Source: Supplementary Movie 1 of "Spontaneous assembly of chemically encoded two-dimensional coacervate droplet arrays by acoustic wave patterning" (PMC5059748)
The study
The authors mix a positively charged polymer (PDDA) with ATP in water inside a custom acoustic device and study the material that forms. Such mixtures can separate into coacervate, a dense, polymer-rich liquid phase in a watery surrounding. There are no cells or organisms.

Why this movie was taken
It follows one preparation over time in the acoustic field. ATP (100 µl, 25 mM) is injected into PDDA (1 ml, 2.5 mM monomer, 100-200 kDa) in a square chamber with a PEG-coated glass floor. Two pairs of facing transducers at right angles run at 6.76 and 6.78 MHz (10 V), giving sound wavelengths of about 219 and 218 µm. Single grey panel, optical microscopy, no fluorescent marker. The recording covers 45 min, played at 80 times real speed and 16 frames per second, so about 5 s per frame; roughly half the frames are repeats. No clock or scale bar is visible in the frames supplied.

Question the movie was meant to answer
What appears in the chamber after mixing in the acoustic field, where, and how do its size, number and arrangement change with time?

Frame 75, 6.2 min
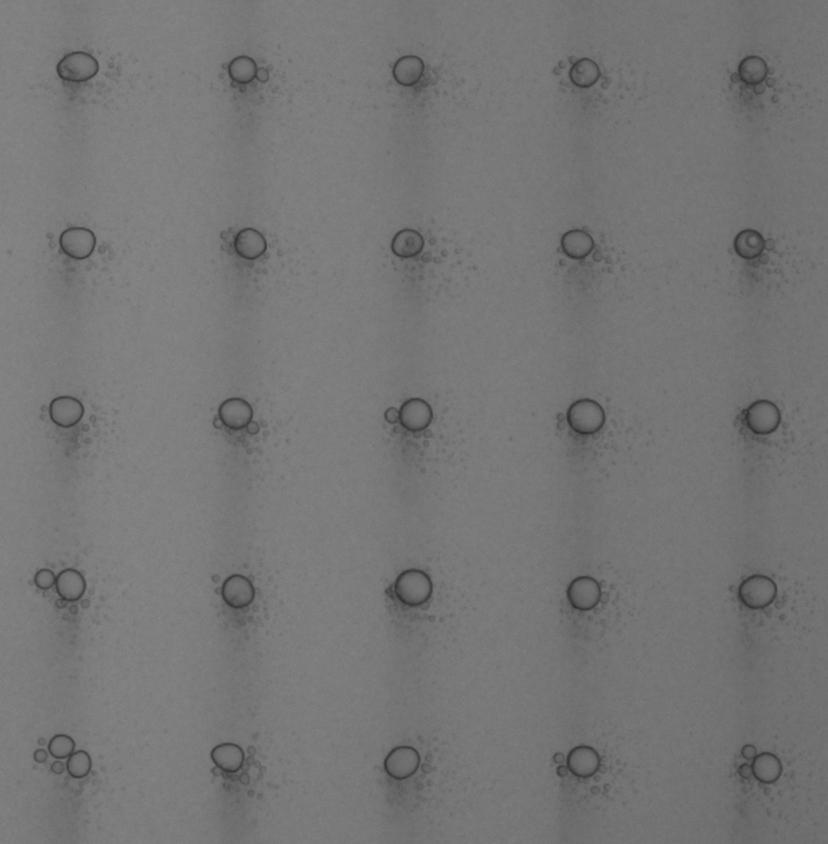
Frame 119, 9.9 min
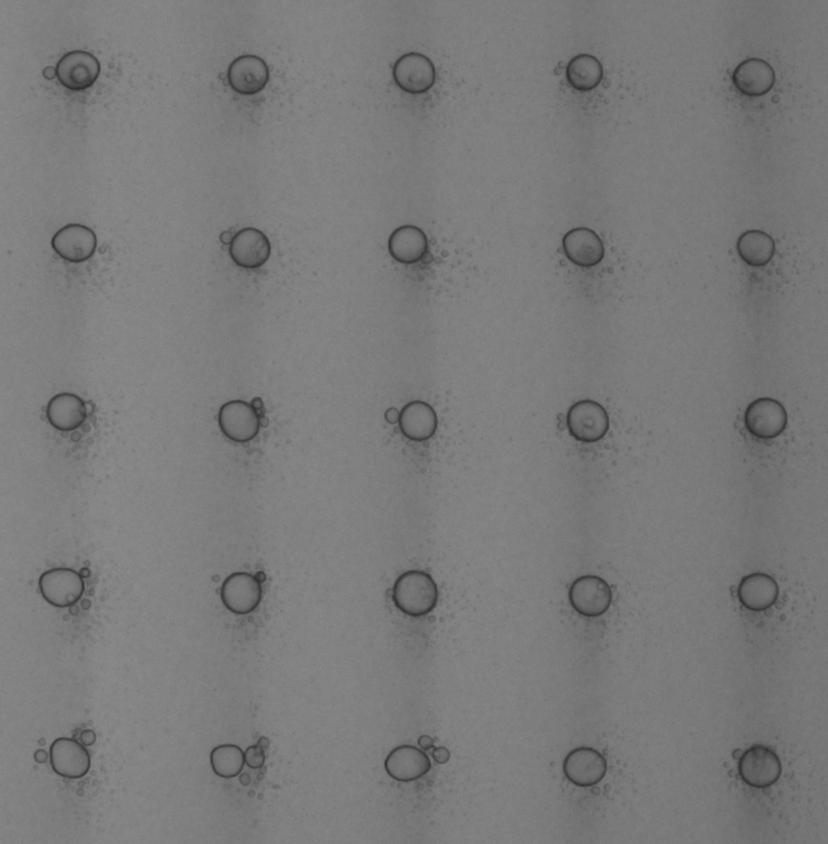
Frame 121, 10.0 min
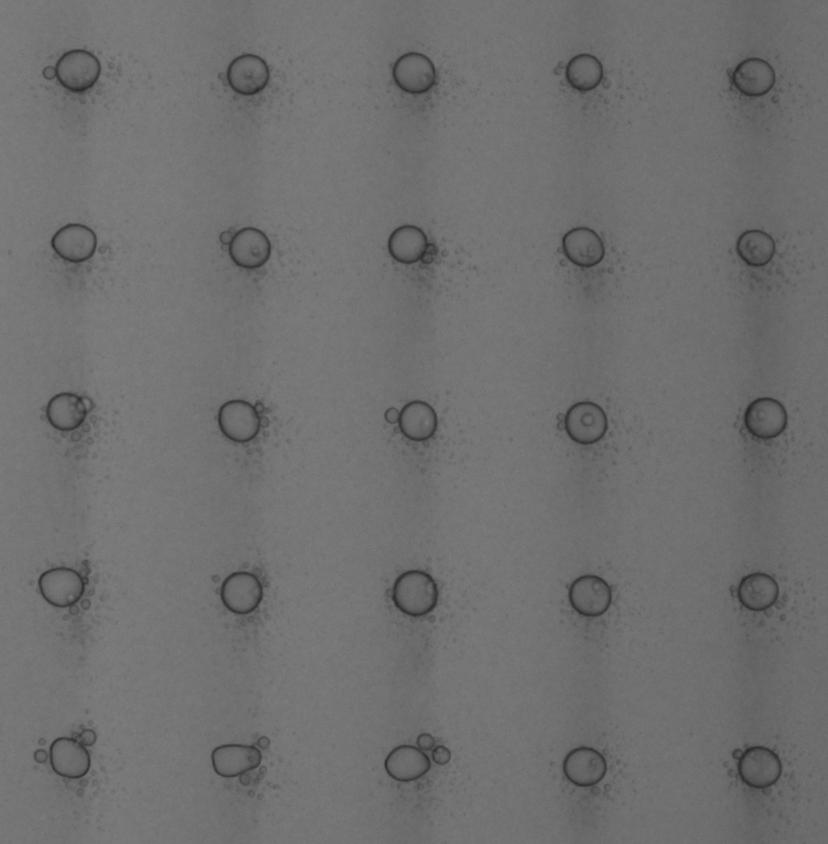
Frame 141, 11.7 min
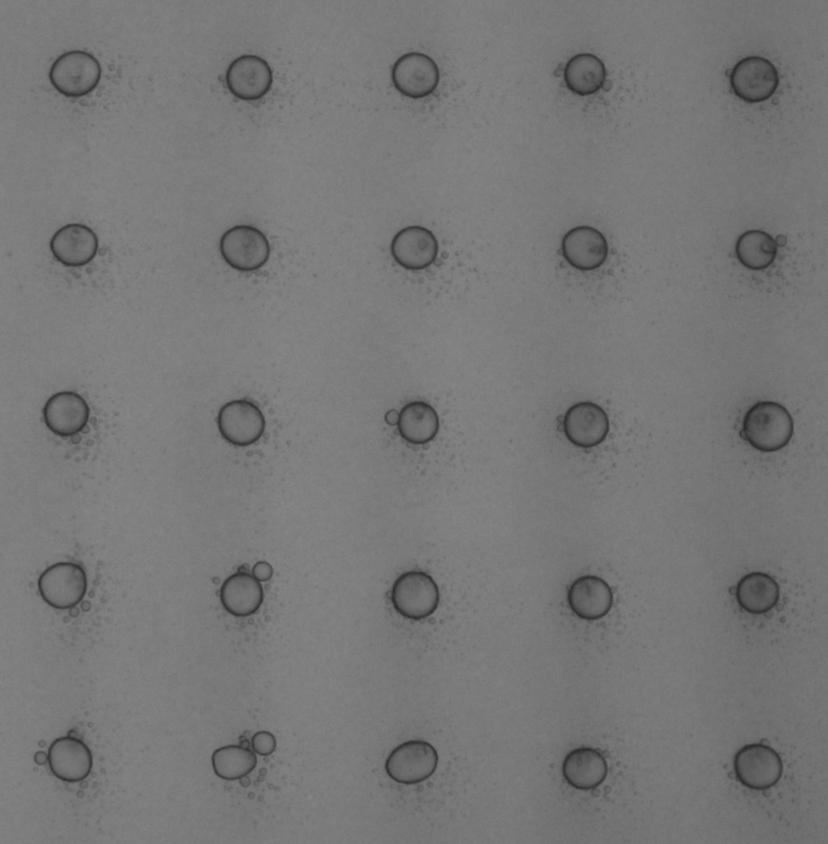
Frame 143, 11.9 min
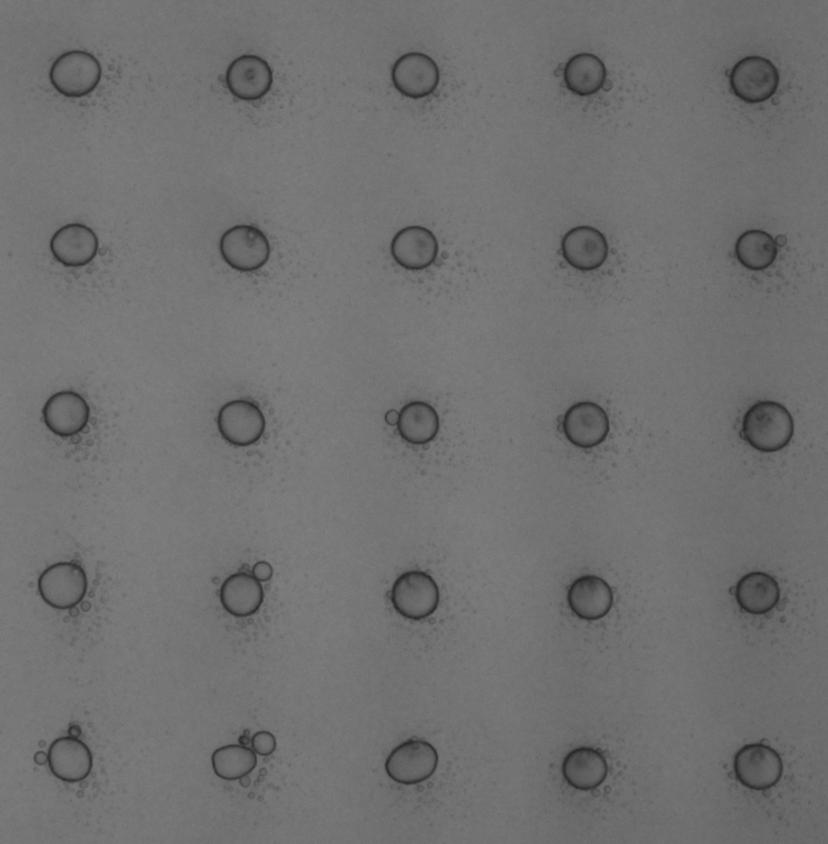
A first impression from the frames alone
The side on which new coacervate lands is shared across traps and turns over time. Frames: at about 4-9 min most resolved satellites touch the left side of their main droplet, while fine grains fan out below and to the right. By about 10-12 min new satellites sit at the upper right (rows 3-5, columns 1-2). At about 12.8-19 min they sit mostly at or near the top. At 20-33 min rings and satellites favour the upper right or right (bottom-left, bottom-right and third-row fourth-column sites, among others). Many late faint rings lie to the right. Random settling would give no shared bearing. Inference: the axis that delivers suspended material drifts relative to the droplets already on the floor, through slow streaming, a change in relative phase, temperature-driven node shift, or a tilt between the levitated and floor nodes. The notes mention a preferred side only once, at 18.9 min. If real, satellites act as a built-in readout of the local flow or trap axis.

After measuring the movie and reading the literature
Late-arriving material shares a drifting side across traps
In one film of 25 droplets held by ultrasound, the haze of still-suspended material lies off to nearly the same side at most traps and that side changes over 45 minutes, while newly landing droplets share a side clearly only in the middle of the film and not always the same side as the haze; the cause is untested.

The first reader proposed that late coacervate lands on a shared side that turns over time, set by one delivery axis. I tested satellites and rings separately from the haze outside each host droplet.

What fails comes first. Haze and ring bearings disagree by 100 deg and then 58 deg, and pooled agreement is weak (cosine 0.27, p=0.016). One axis is therefore not supported. By site, the early left bias (p=0.058), the f91-143 bias (p=0.14) and the late right bias (p=0.051) all fall short. Only 1 of 12 fine windows survives correction. About 7-9 of 32 checked detections were wrong, mostly late. The objects scored also change from touching satellites to overlying rings.

What holds is narrower. At f144-227, 10 of 13 sites lie within 45 deg of the top; at f228-311, 9 of 10 lie within 45 deg of the upper right. Shuffling within sites still gives p=0.0002 for dependence on time, with repeated tracks collapsed. The sequence wanders; steady rotation is not shown.

The haze is stronger. Between 21 and 25 of 25 traps lie within 45 deg of the mean in 8 of 9 windows, and 15 of 25 at f144-171. Its direction moves from below, through upper right, to right and slightly below. Folded images show vertical lanes giving way to horizontal bands and then off-centre patches. Traps share lanes, so they are not independent. Early haze may include static grains, and late signals are weak. Hosts move about 10 px, and cuts carry no image shift.

The one testable companion movie supports a shared, shifting offset: 18 of 24 sites agree, and 15 of 20 paired sites move the same way in x. It also shows a gradient with most top-row traps pointing the other way, its detections were not hand-checked, and its hosts are weakly attached.

The cause is untested. Drifting nodes, perhaps through thermal change of sound speed, and slow streaming, which moves fine particles more than large ones, both remain. No temperature, phase, flow or depth was recorded, so even the height of the haze is inferred.

The source prints stills of this recording in Supplementary Fig. 4, and off-centre haze appears in Fig. 2a. In the parts I read, it analyses sizes and not direction. What remains new is a count of shared direction in one experiment with partial support from a second: modest, and most useful as a warning about trap drift.

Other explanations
1) Slow streaming or convection of fine haze (40%, may act together with field drift). FOR: small particles follow streaming and large ones radiation force (PMC5539529), which fits haze and rings differing; the chamber is open; irregular haze crosses the field at f227-235. AGAINST: haze keeps lattice-spaced lanes in many windows. No flow was measured.
2) Change in event type and detector errors (about 5% for the haze, a larger risk for ring bearings). FOR: touching early, overlying later; about 7-9 of 32 marks wrong. AGAINST: the middle windows hold by site and the haze was measured separately.
3) Fixed optical tilt (5%). FOR: gives a shared bearing. AGAINST: the bearing changes without image shift. A height change moves it along one axis only. Chamber rotation was not done.
4) Cuts, refocus, lamp changes (5%). FOR: some haze changes fall near cuts at 143 and 226. AGAINST: registration 0.05 px or better, little sharpness change.
5) Site geometry and pinning (5%). FOR: may explain the early left bias. AGAINST: within-site shuffling p=0.0002.

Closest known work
Nearest opened: PMC5059748 (source): same recording, with lanes and satellites visible in print; no direction or drift analysis in what I read. Left as new: the count of traps sharing a direction and its change with time.
PMC5539529 (opened by keyword): two-dimensional standing waves near 6.9 MHz; small particles follow streaming, large ones radiation force. Same: a mechanism for haze and rings differing. Differs: polystyrene beads, no pinned droplets or slow shared bearing in the passages read.
PMC6235394 (opened by keyword): temperature and salinity shift acoustic resonance through sound speed. Same: a possible drift cause. Differs: single-node flow focusing.
PMC6658542 (opened by keyword): acoustic coacervate arrays; the keyword search found nothing relevant.
PMC8781164: opening only, not opened.

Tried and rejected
Rejected: local-contrast vectors, dominated by host rim and static grains. Rejected: ring scoring with uncorrected early hosts. Rejected: stage shift at cuts. Rejected: a within-field gradient in Movie 1 (R2 0.10-0.11, n=23). A check returned nothing. A check found no identical consecutive frames (probably compression noise). The fitted x lane at +64 to +67 px for f211-236 and low-amplitude x lanes at f161-208 are not used for distances. Withdrawn from my first version: that Movie 2 has no shared bearing; a check shows 18 of 24 sites do share one, with top-row exceptions.

